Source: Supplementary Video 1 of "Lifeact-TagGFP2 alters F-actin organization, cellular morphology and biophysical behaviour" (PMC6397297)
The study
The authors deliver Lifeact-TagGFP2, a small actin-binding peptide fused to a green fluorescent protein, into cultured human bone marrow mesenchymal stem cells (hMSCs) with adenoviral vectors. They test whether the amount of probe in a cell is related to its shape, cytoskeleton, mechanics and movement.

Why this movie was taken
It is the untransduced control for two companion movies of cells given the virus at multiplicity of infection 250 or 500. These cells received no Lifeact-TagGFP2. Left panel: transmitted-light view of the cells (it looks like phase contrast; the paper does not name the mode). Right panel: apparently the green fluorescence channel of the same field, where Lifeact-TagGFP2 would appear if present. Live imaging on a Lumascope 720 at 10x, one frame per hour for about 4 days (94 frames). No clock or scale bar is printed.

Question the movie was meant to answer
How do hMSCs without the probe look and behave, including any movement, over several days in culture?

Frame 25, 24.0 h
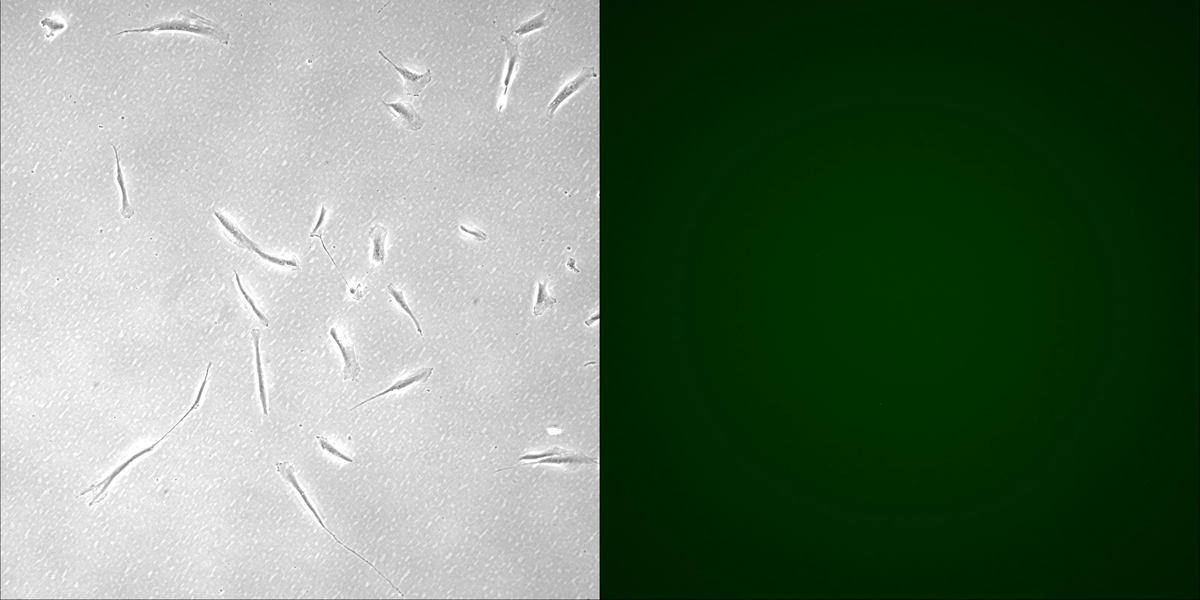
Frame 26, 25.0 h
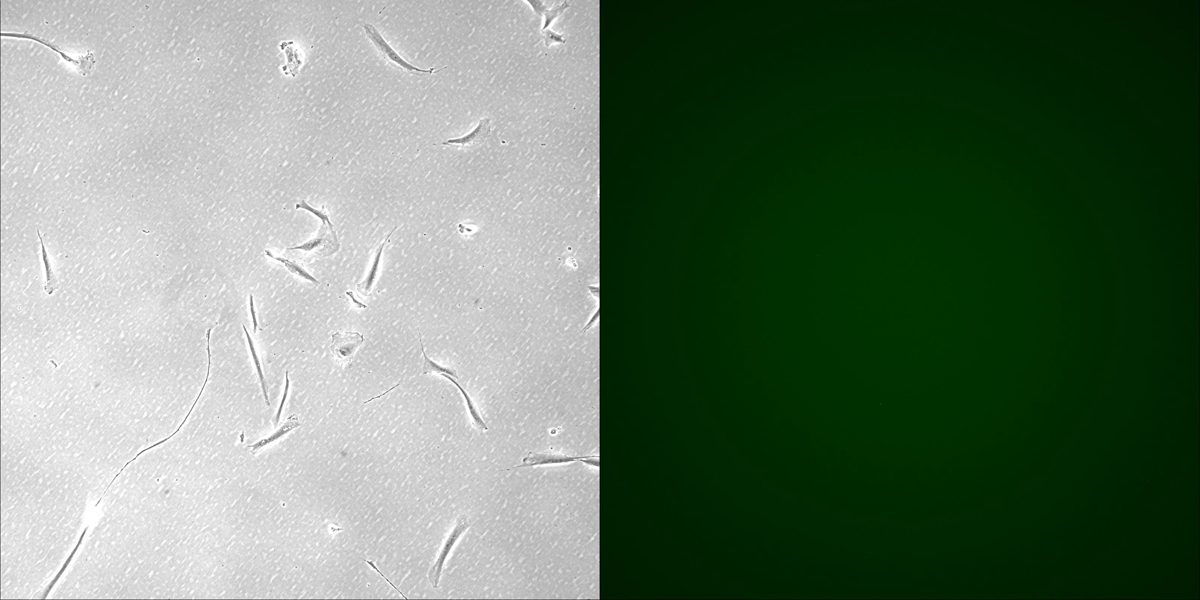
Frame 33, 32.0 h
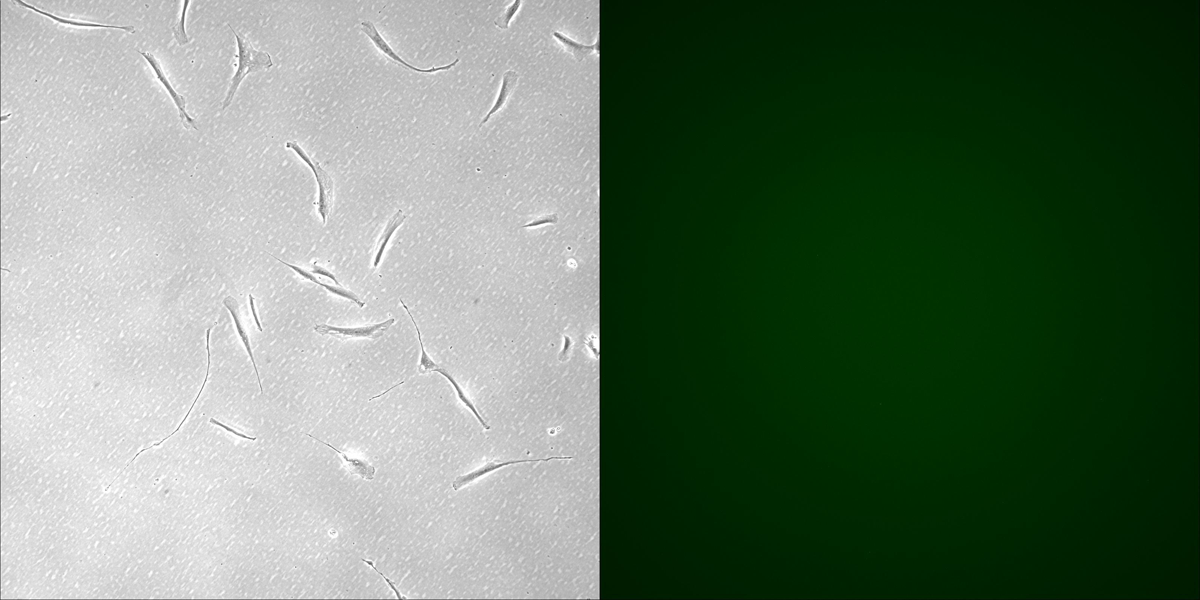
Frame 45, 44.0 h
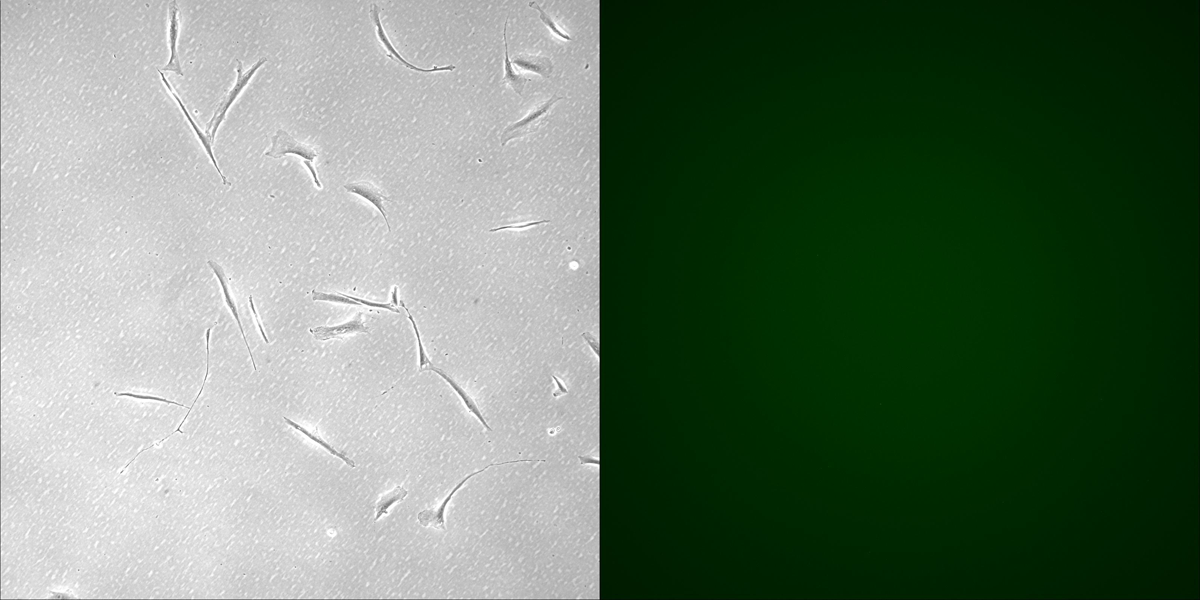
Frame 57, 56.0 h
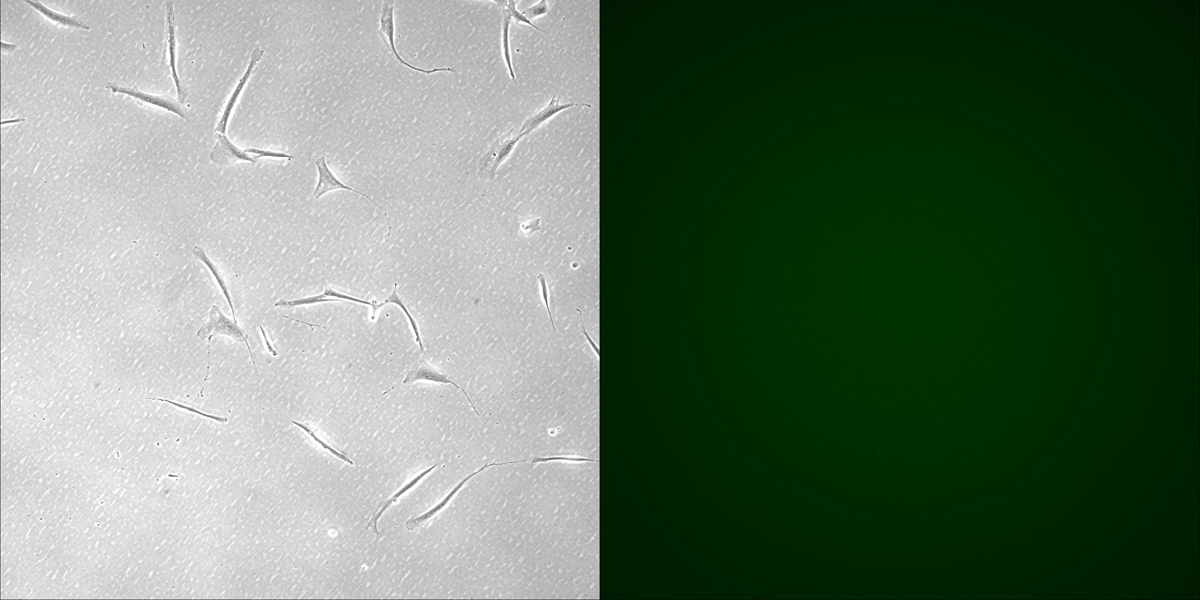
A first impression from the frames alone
A cell extends along a discarded tail track about 30 h after it was laid, then holds near its far end. At 24 h (frame 25) a spindle's thin tail lies here; at 25 h only a detached segment is left, and it decays to a faint row of dots that I can still make out at about 53-55 h. Between 56 and 61 h the neighbouring cell turns and sends a process through that spot in the same orientation. From about 63 to 82 h its tip stays close to where the old tail ended, and it draws back slightly by 85 h. The notes credit a torn tail with guidance once, within hours (33-34 h). Here the delay is about a day and the front also seems to stop near the track's end. It is known from other work that fibroblast membrane tracks can steer following cells. That this track steered or stopped the cell is inference. The cell may even be the one that left the tail, retracing its own path, but the 24-25 h break prevents proof.

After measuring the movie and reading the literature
Stem cell grows back along an abandoned tail
In one case in a culture of unlabelled human stem cells, a torn-off tail fragment stayed on the dish for more than 30 hours and a neighbouring cell, possibly the one that left it, then turned and grew an arm along the same line; whether the fragment guided it is untested.

A migrating mesenchymal stem cell can tear off its thin tail and leave it on the dish. Did a process seen more than a day later run along such a remnant, and did the remnant guide it? The first part is seen, once. The second is untested: no track was removed or labelled, and the movie breaks where cell identity matters.

At 24 h a spindle right of centre has a trailing tail; at 25 h a separate segment remains. It thins to two beads that keep the same line, -29 to -31 degrees, for over 30 h. They were absent before the tail was laid and are still present at 57 h as the new front arrives. The neighbouring cell, which had lain steeply across the track, turns at 55-58 h and extends within 1 pixel and about 6 degrees of the residue. Drift is negligible. The tip then holds about 5 pixels from the old tail's end from 64 to 78 h and later withdraws. This is not good evidence for a stop signal, because the earlier cell body had lain well beyond that point.

Counts speak against a general rule. Of four detached residues followed by eye in this movie, one was clearly followed; one was crossed and passed by, one had a cell lying along it early and its site was crossed later, and one was re-entered only roughly. In the two companion movies I established no such case. A weaker trend exists: newly occupied patches fall, aligned, on long-vacated cell ground more often than on nearby shifted ground (8 against 2.65; 12 against 4.8; 5 against 0.5). But the 25 patches merge into 18 events, mostly returning bodies, and only two had a visible residue beforehand. A line detector that recovers the focal event gives a similar but noisy excess (8 of 47 against 2.3; 6 of 57 against 2.7; 3 of 102 against 1.4); an earlier version gave none and was uninformative. A second lane was retraced with no residue visible, so old ground or an invisible surface feature may matter more than the fragment.

The likeliest single reading, at about 40%, is that the cell that shed the tail came back over its own adhesive footprint. Coincidence follows closely at 35%. Authorship is inferred: companions show a green step at the same interval, suggesting a pause.

In what I read, the source paper reports only distance and directionality against probe level. The nearest precedent is PMC10431708: fibroblast tracks that last for days, are also made by stem cells, and guide cancer cells. Self-retracing is known for epithelial cells (PMC8257581). What remains is one suggestive stem-cell example. Labelled tracks, removed before re-entry, would decide it.

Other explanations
1. Coincidence plus post-hoc selection (about 35%). For: a random direction falls within 6 deg of a line about 3-7% of the time (inference), there are many processes and residues, and only 1 of 4 hand-followed residues was clearly followed. Against: about 1 px lateral match as well and the aligned excess.
2. Fixed substrate feature (scratch, local adhesiveness) orienting both tail and process (about 15%). For: the second lane is reused with no visible residue. Against: no dark line before the tail; a cell there at 4-9 h lay more steeply. An invisible feature is not excluded.
3. Intrinsic reversal or regrowth along the cell's former axis without reading the track (about 10%). For: own-end regrowth does occur, including this cell's own right-hand tail. Against: the cell had lain roughly 75 deg across the track from 25 to about 54 h.
4. Drift or background texture taken for dots: excluded.

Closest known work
Nearest: PMC10431708 (opened, passages): migrating fibroblasts leave integrin beta5-anchored membrane tracks stable for days; its text says mesenchymal stem cells make them too (fig. S1C, not viewed); cancer cells adhere to and migrate along them, and removal abolishes this. Same: lasting residue, later directed entry. Left as new: the follower is an hMSC, possibly the author of the track, re-entering after about 32 h; one unperturbed event.
PMC8257581 (opened, passages): MDCK cells on micropatterns leave long-lived fibronectin/laminin footprints, retrace them and reverse at the edge. Differs: epithelial, patterned, no visible torn tail.
PMC9926842 (opened, passages): human marrow MSCs leave retraction fibres and migrasomes that detach or degrade over 24-72 h and hold blood-lineage cells; no MSC following in the passages read.
PMC7190671 and PMC9091308 (not opened): cells following exosome- or vesicle-rich trails.

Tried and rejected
Column-minimum track fit: wandered into noise. Random-line darkness: not decisive. Pixel re-entry: 0.164 vs 0.074 with a 10-frame gap, but open to own-end regrowth; with a 20-frame gap the raw fraction in the main movie (0.088) is inside the null range (maximum 0.120), and 1 of 60 shifts matches or beats the aligned fraction in the main movie and in other2. Patch test: 25 patches, not independent (the focal event gives 3 of the main movie's 8), so its p values (0.003, 0.001, 0.00005) are overstated; 18 events after merging. Residue detector 1 crashed, a rerun gave no output, and the working version missed the positive control in its printed list. Detector 2 finds the focal event but is contaminated, almost wholly by texture in the other3 lines shown; its excess is only suggestive. 'Stops at the track's end' is not accepted.

